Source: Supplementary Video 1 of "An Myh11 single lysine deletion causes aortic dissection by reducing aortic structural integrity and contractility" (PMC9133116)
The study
The authors made mice with a deletion of one lysine (K1256del) in Myh11, the smooth muscle myosin heavy chain gene, a variant found in families with thoracic aortic aneurysms and dissections. They study the aortas of these mice and also cells derived from induced pluripotent stem cells (iPSCs).

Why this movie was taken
IPSCs were made from mouse embryonic fibroblasts by stable expression of Oct3/4, Sox2, Klf4 and c-Myc. To test pluripotency, embryoid bodies were formed by the hanging drop method and left to differentiate. The movie most likely shows a wild-type embryoid body culture with the cells growing out of it; the caption and frames give no genotype, so this comes from the text. It is a single transmitted-light field with no panels or labels. No fluorescent marker is mentioned, and the colours do not report a named marker. Culture day, frame interval, playback speed and scale are not given.

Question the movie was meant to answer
What do the cells in and around the embryoid body look like and do over the recording, and does any behaviour differ between parts of the field?

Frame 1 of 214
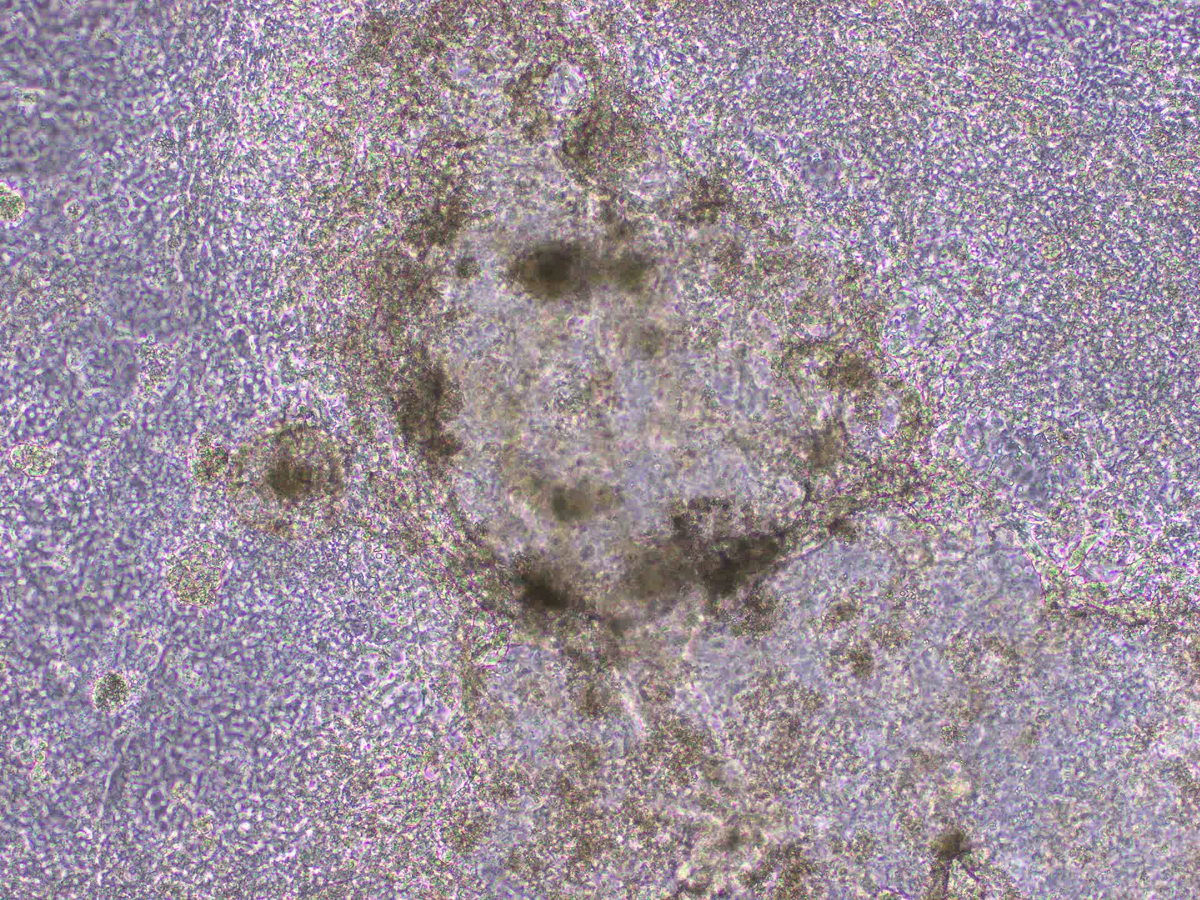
The mouse iPSCs have attached as an embryoid body and spread into a broad, crowded culture, well past the free-floating sphere stage. In a hanging drop, pluripotent cells aggregate through E-cadherin adhesion. Once the signals that hold them pluripotent fade, embryoid bodies from other lines form derivatives of all three germ layers, and after plating cells migrate out and keep dividing. Here a thick central mound persists, with a paler interior partly ringed by dense tissue that blocks transmitted light because cells, and probably dead cells and debris, are piled several layers deep. Around it lies a near-confluent sheet of small, tightly packed cells, with a few compact satellite clusters that may be secondary aggregates or local overgrowth. The tissue below the mound is more uneven and granular, so the outgrowth is already heterogeneous.

Shape alone cannot assign these cells to a lineage. The recording tests what a still cannot: whether any region behaves as a functional tissue. In other embryoid bodies, mesoderm can yield cardiomyocytes that contract spontaneously, driven by rhythmic calcium release onto sarcomeres, and smooth muscle can also contract, usually more slowly. One frame shows no motion, so contraction remains only a possibility, and local, repeated tissue displacement would be the evidence to look for.

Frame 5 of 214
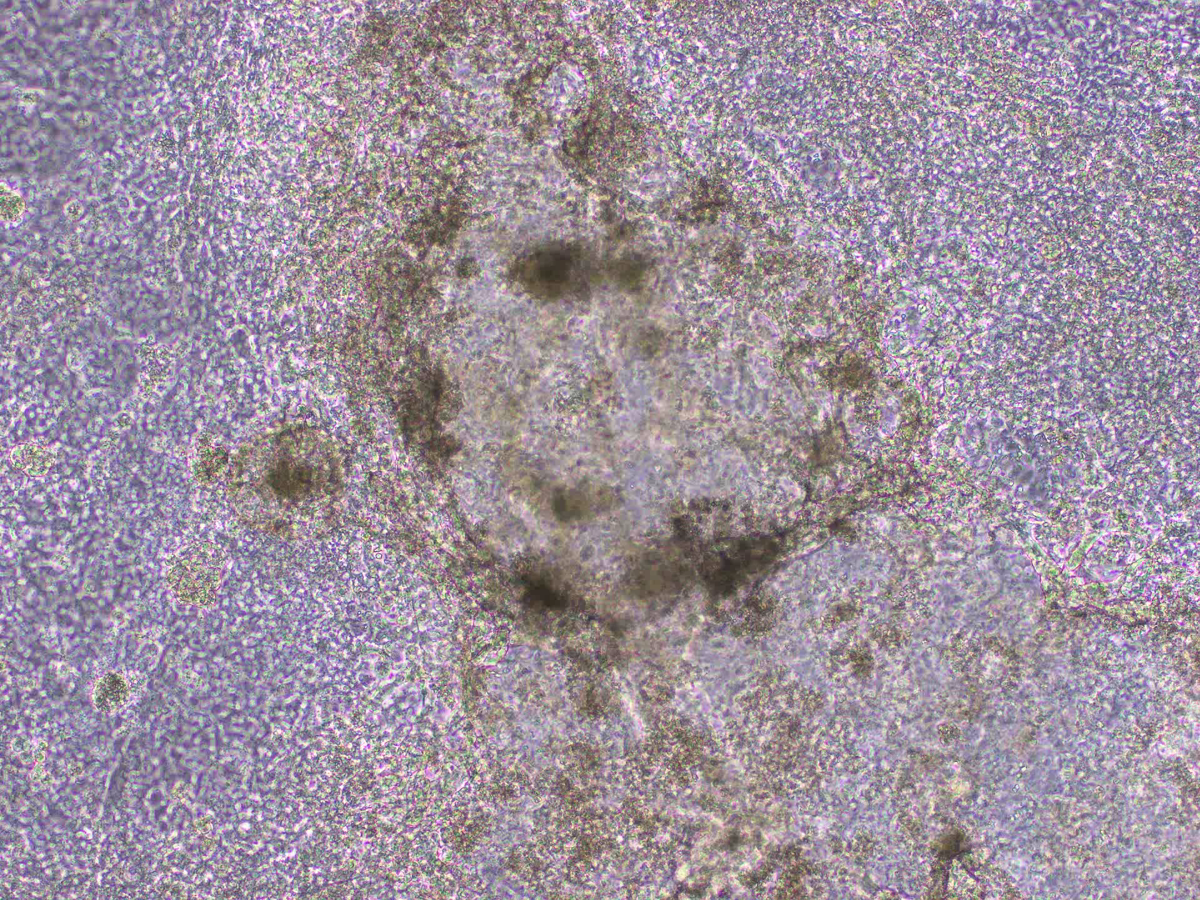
The culture is not fully at rest even in these few frames: tissue at the edges of the mound is still settling, and tissue above it is just starting to move. Over frames 1–3 the lower left rim and the right margin make a small, fading shift, and the branching strand in the outgrowth probably does too. This looks like the end of a recoil, so these cells probably shortened just before the recording began. In the latest frame, the column of tissue running up from the two upper clumps abruptly changes at its far end, at the edge of the field. The mound's interior, the dense lower clumps, the left satellite cluster and the surrounding sheet keep their positions.

Embryonic cardiomyocytes in other embryoid bodies rest between beats, when cytosolic calcium is low and their sarcomeres relax, so the still mound may be in such a pause. Equally, it may contain no contractile cells. The frame interval is unknown. If the movement above the clumps spreads, returns and then repeats, that would point to beating; a lasting change would suggest migration or remodelling.

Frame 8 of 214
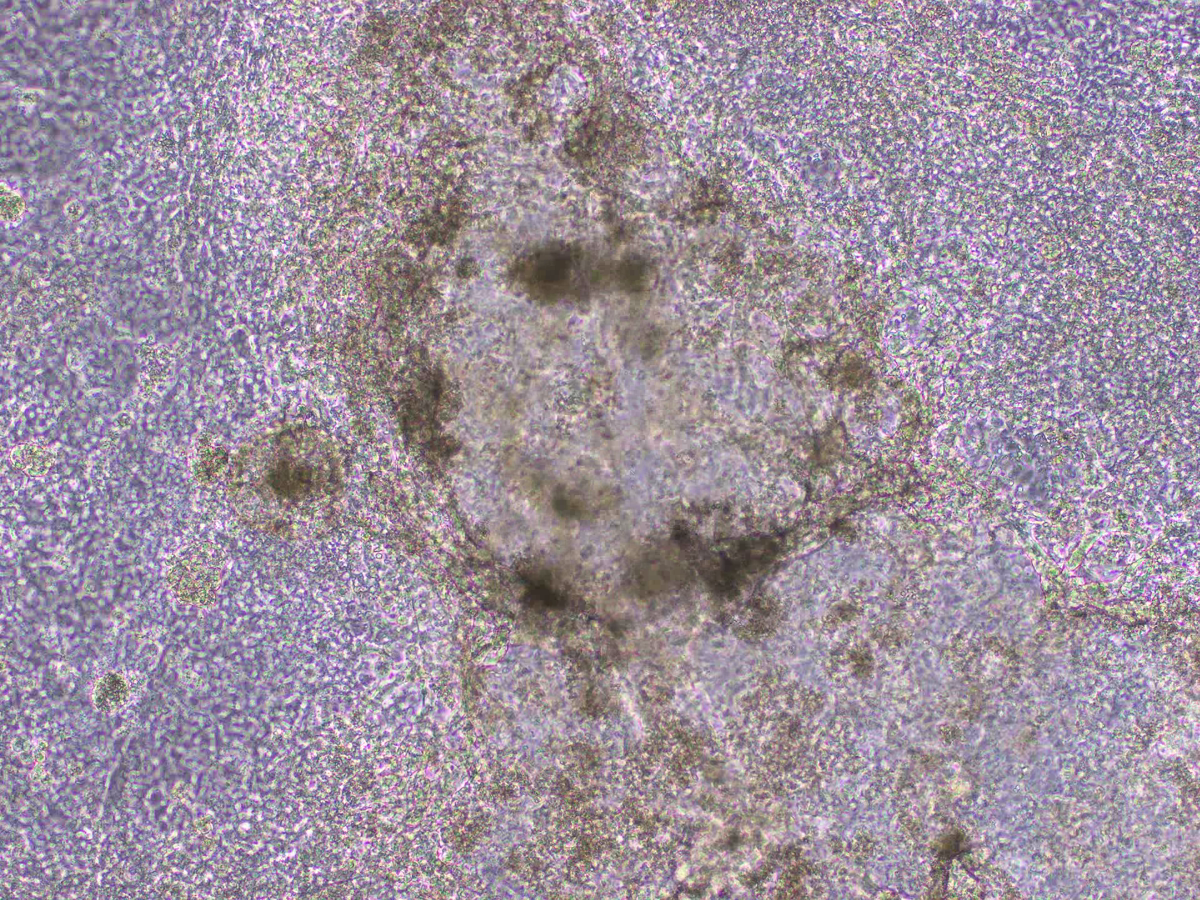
A contraction now reaches the embryoid body from above, the first sign that part of this culture is contractile. The tissue column above the two upper clumps moves first and is almost fully displaced by frame 7. The mound's interior follows over the last two frames: its pale centre smears, the smaller upper clump darkens and changes outline along with the tissue just beneath it, and a small knot on the inner edge of the lower right rim darkens. The left satellite cluster and the surrounding sheet stay in place, which argues against a stage or focus shift. The smearing may include some compression blur.

So sudden a change is too fast for migration or growth, and its order, column first and mound within about one to two frames, suggests a signal spreading through coupled cells. Probably depolarisation passes through gap junctions, and calcium then activates actomyosin in each cell it reaches. The start may lie at or beyond the edge of the field. Cardiomyocyte-like cells are the leading guess, but no recoil or repeat has been seen yet, so beating is not established.

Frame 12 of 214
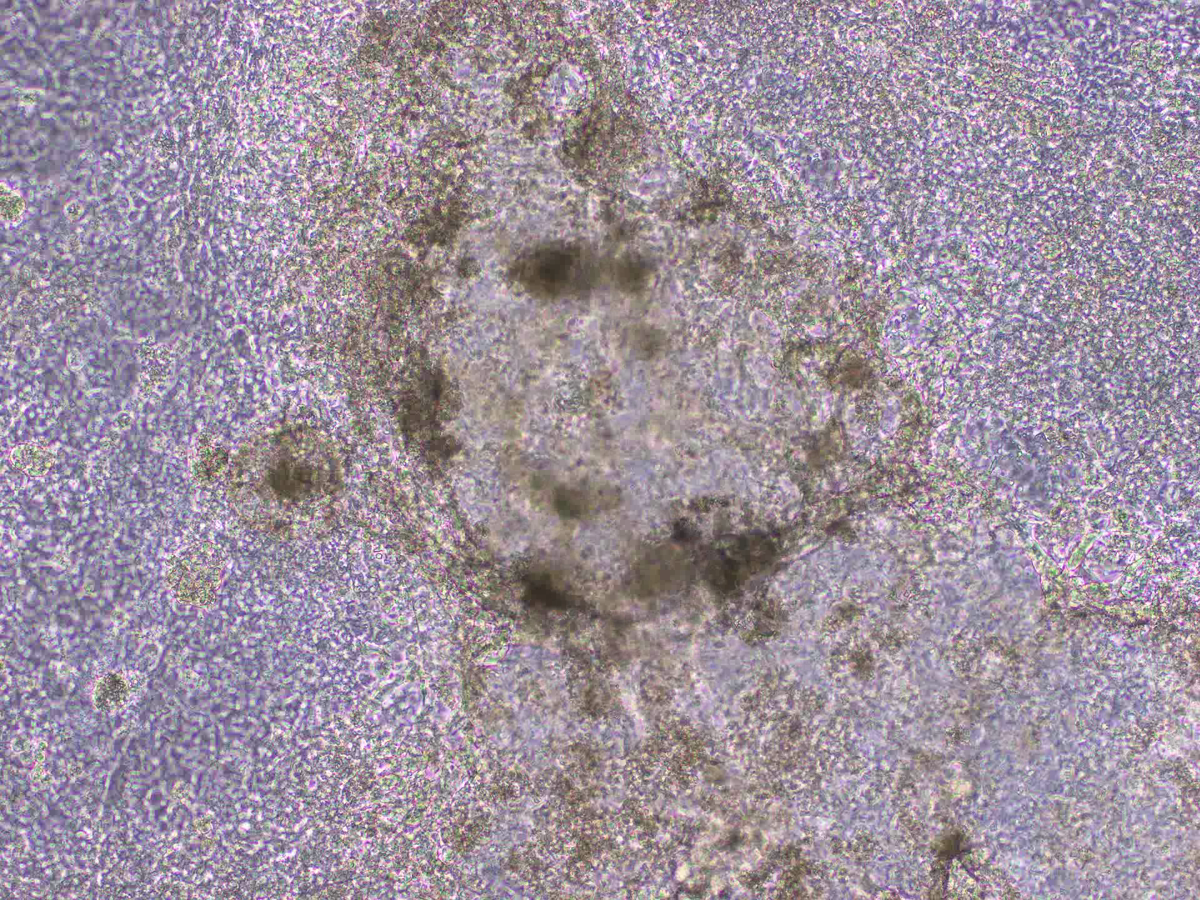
The mound completes its contraction and relaxes, supplying the recoil that was missing. The knot on the inner edge of the lower right rim is darkest around frames 9–11, and the smaller upper clump and the spot beneath it are most compact at about frame 10; all have largely loosened by frame 12. The tissue column above the clumps, which moved first, is back in place by about frame 11. As the mound lets go, the lower left rim and the right margin start to shift in the latest frame. The left satellite cluster and surrounding sheet again stay in place.

A quick displacement followed by return fits a twitch better than migration or lasting remodelling. In cardiomyocytes, relaxation follows as SERCA pumps calcium back into the sarcoplasmic reticulum and the sodium–calcium exchanger exports the rest; crossbridges then release and stretched tissue springs back. That is probably what is happening here, though calcium is not measured. The late shift of the rim could be recoil from the mound, or a delayed contraction of its own. Rhythm still needs a repeat.

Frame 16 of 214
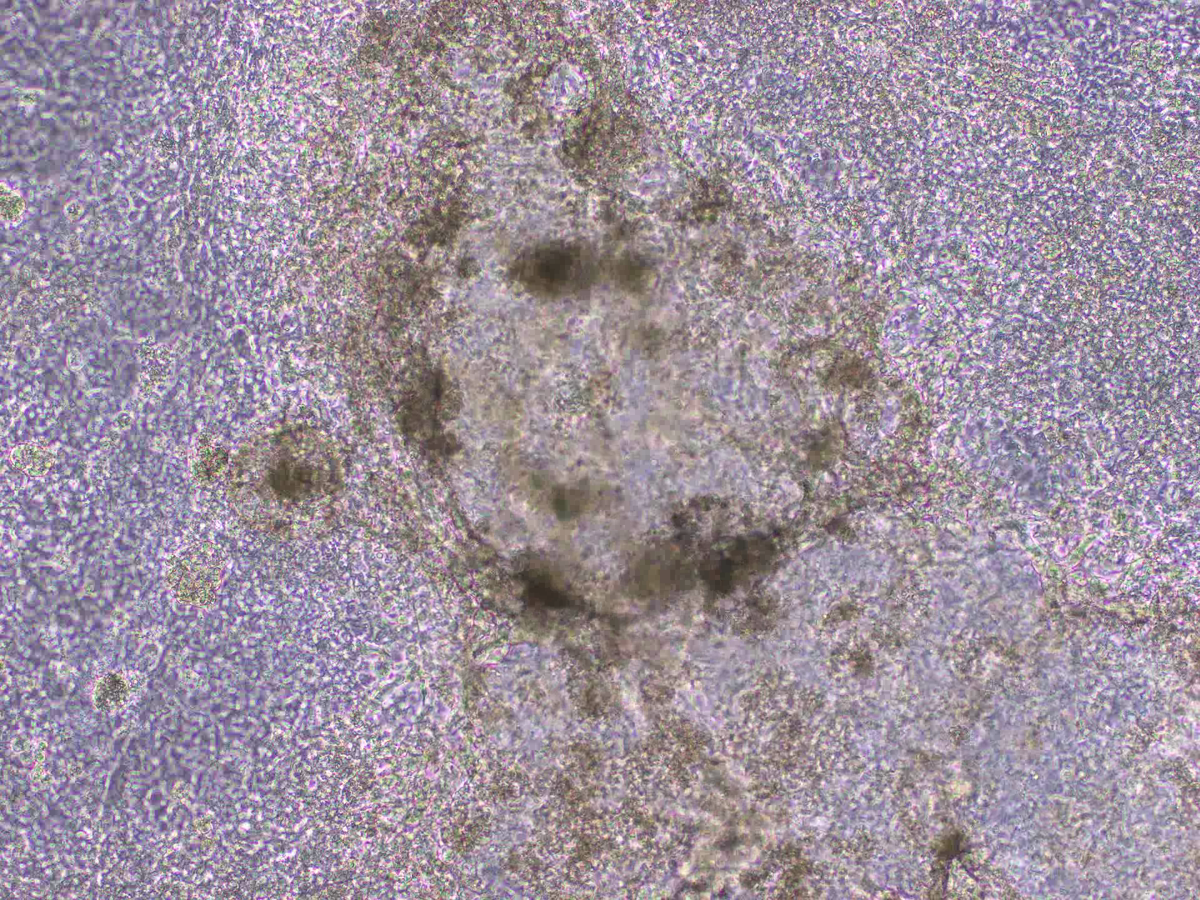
The mound's interior is relaxed, and the contraction has moved outward into the rim and the outgrowth. The lower left rim draws in along the mound's base and the right margin shifts together around frames 12–14. The branching strand in the outgrowth, well outside the mound, then moves abruptly at about frame 14 and peaks near frame 15. The left satellite cluster and surrounding sheet hold still.

This is probably the second half of the same beat rather than a weak new one. Passive tugging should be greatest while the mound is pulling, and should fade with distance. Instead the strand hardly moves at the mound's peak, then shifts sharply about six frames after the mound began to contract. A delayed, separate contraction fits better, with excitation crossing from mound to rim and then to strand. In other cardiac tissue, gap junctions carry action potentials from cell to cell (PMC8465208), and sparse coupling or narrow bridges slow the passage. A second focus triggered by the first is possible. Rhythm remains unproven.

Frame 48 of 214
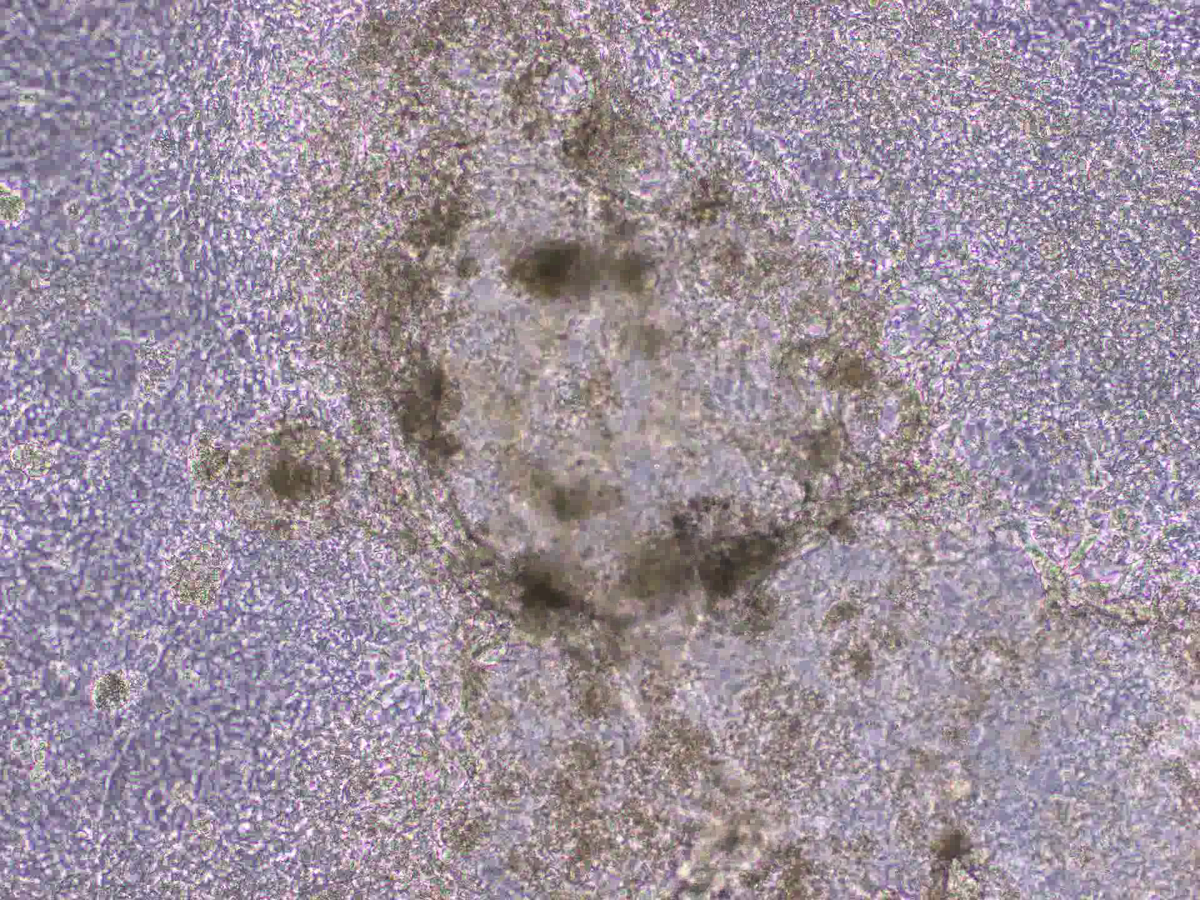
The embryoid body contracts twice more, with its deepest shortening near frames 26 and 41, so spontaneous beating is now the best reading. The spacing of about 15 frames matches that from the first beat. Each time the tissue column above the upper clumps moves first; then the lower right rim gathers into a darker wedge, its inner knot darkens and the smaller upper clump narrows. About four frames after the mound starts, as it loosens, the lower left rim and right margin shift, and the branching strand follows about two frames later. The left satellite cluster and surrounding sheet stay still.

A brief twitch with full recoil and a longer rest fits cardiomyocyte-like cells better than slow smooth muscle tone, though no marker confirms this and the rate in real time is unknown. The repeated order, with nearly fixed delays, favours one excitation started by pacemaker-like cells near the column and passed on through gap junctions, rather than independent foci. Between beats the mound returns to nearly the same arrangement, so beating has not visibly remodelled it.

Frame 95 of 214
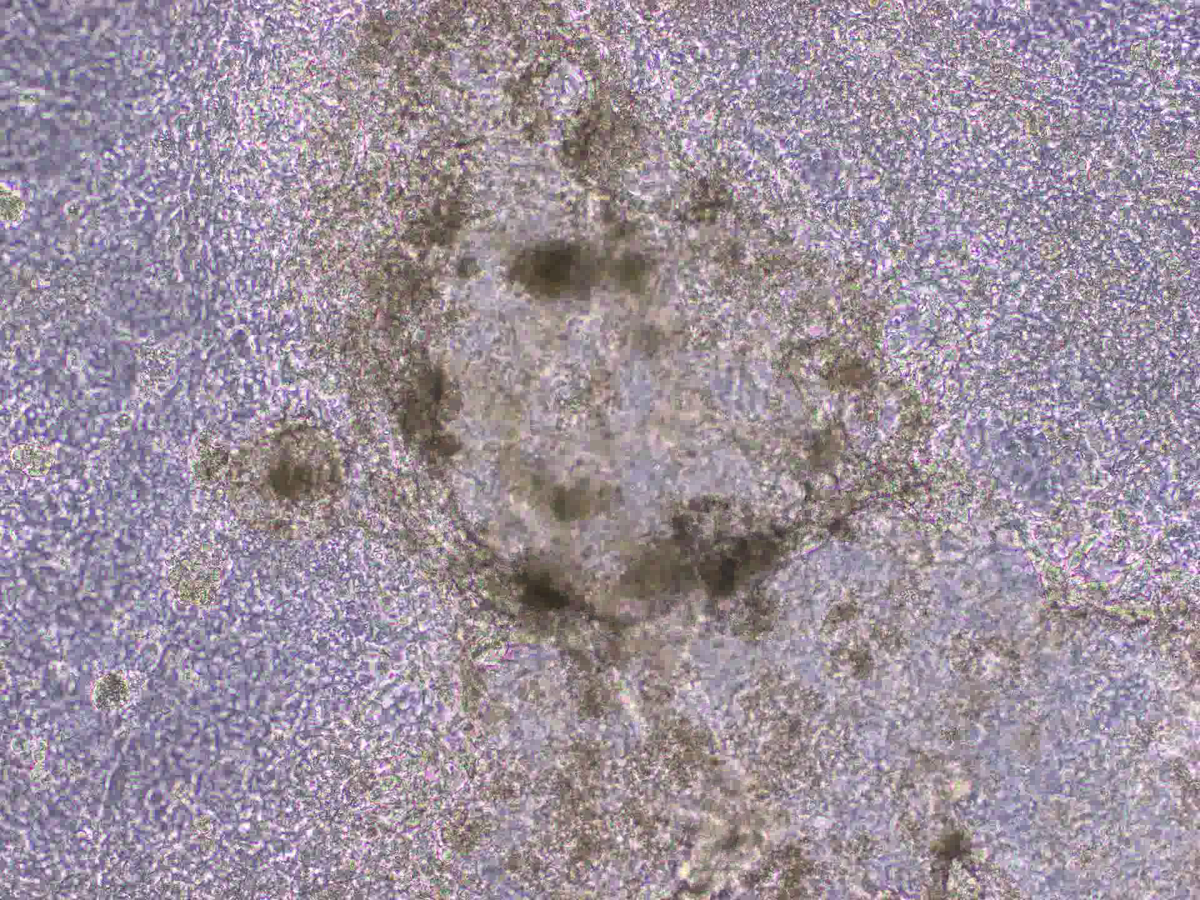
The embryoid body beats three more times, near frames 57, 72 and 87, at a steady 15–16 frame spacing, and its resting form is essentially that of frame 48. In the latest beat, the small knot on the inner edge of the lower right rim darkens over about four frames and the tissue loosens over roughly another four. The knot may darken because its cells pack together or because they shift vertically through focus. The smaller upper clump changes as strongly as the knot and almost at the same moment, and the column above it moves earlier still, so the upper tissue is probably not just pulled by the rim. The rim's outer parts and the branching strand again shift four to six frames later.

Returning to the same shape suggests that elastic matrix and cell junctions store and release the strain. In mouse embryonic stem cell-derived cardiomyocytes, the HCN pacemaker current supports self-paced beating without nerves (PMC4575154), and something similar probably happens here. The left satellite and the surrounding sheet stay still. If these are cardiomyocytes, they show a mesodermal derivative, but beating alone says nothing about the other two germ layers.

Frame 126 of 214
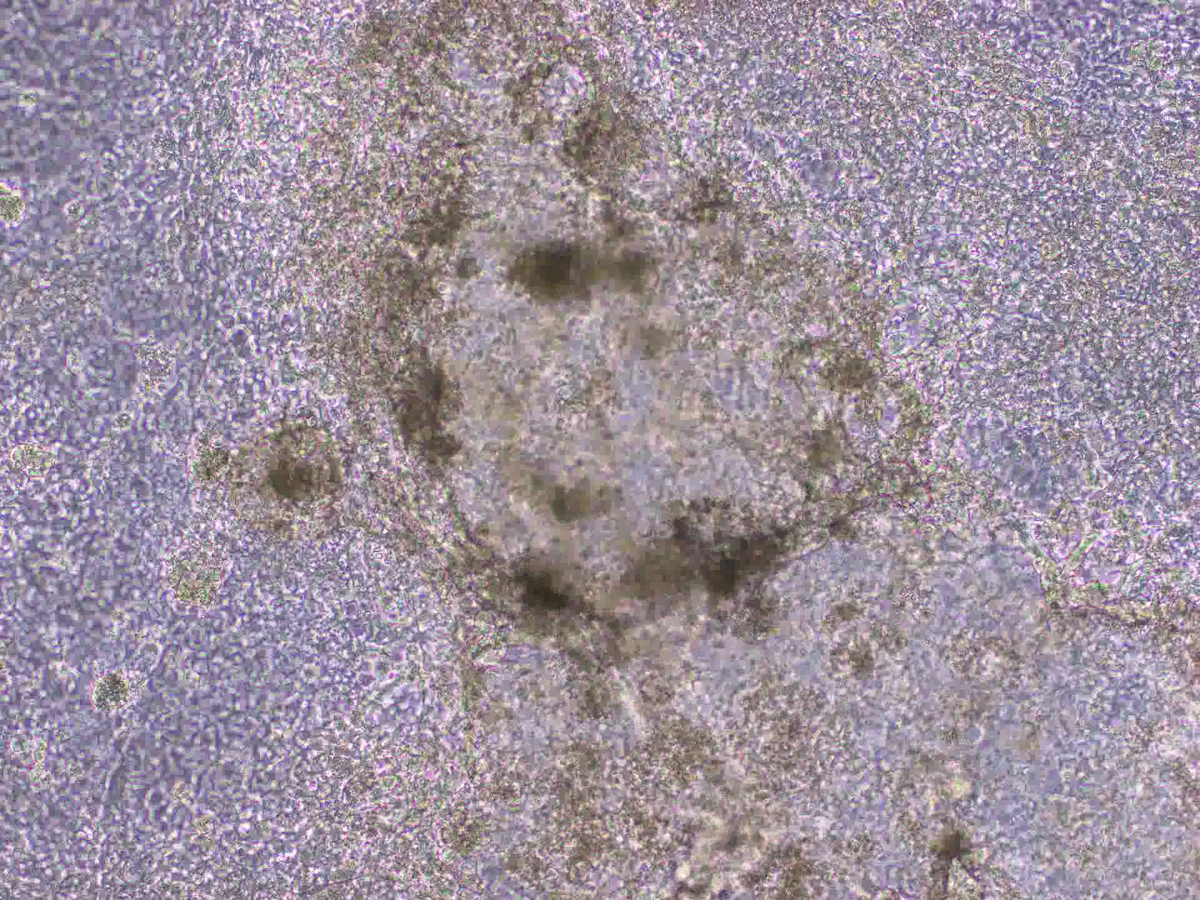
The embryoid body beats near frames 103 and 118 without visible fatigue or lasting change in shape. In each beat, the knot on the inner edge of the lower right rim and the small spot beneath the smaller upper clump darken over about two to four frames, then fade together within roughly two more. The lower left rim, right margin and branching strand follow in the same order as before. By frame 126 the column above the clumps is moving again and the knot is darkening slightly, sooner than the earlier spacing would predict, so the next beat is starting early.

Such regular delays support one electrically linked network, with the mound firing before the rim and outgrowth, although no voltage or calcium is recorded. Sustained twitching needs ATP to cycle myosin and to pump calcium back after each beat. In immature iPSC-derived cardiomyocytes, glycolysis is a major energy source (PMC6769886), so it probably supplies much of it here. The left satellite and the surrounding sheet still do not join in; their cells are probably non-contractile, or contractile but not coupled to the beating network.

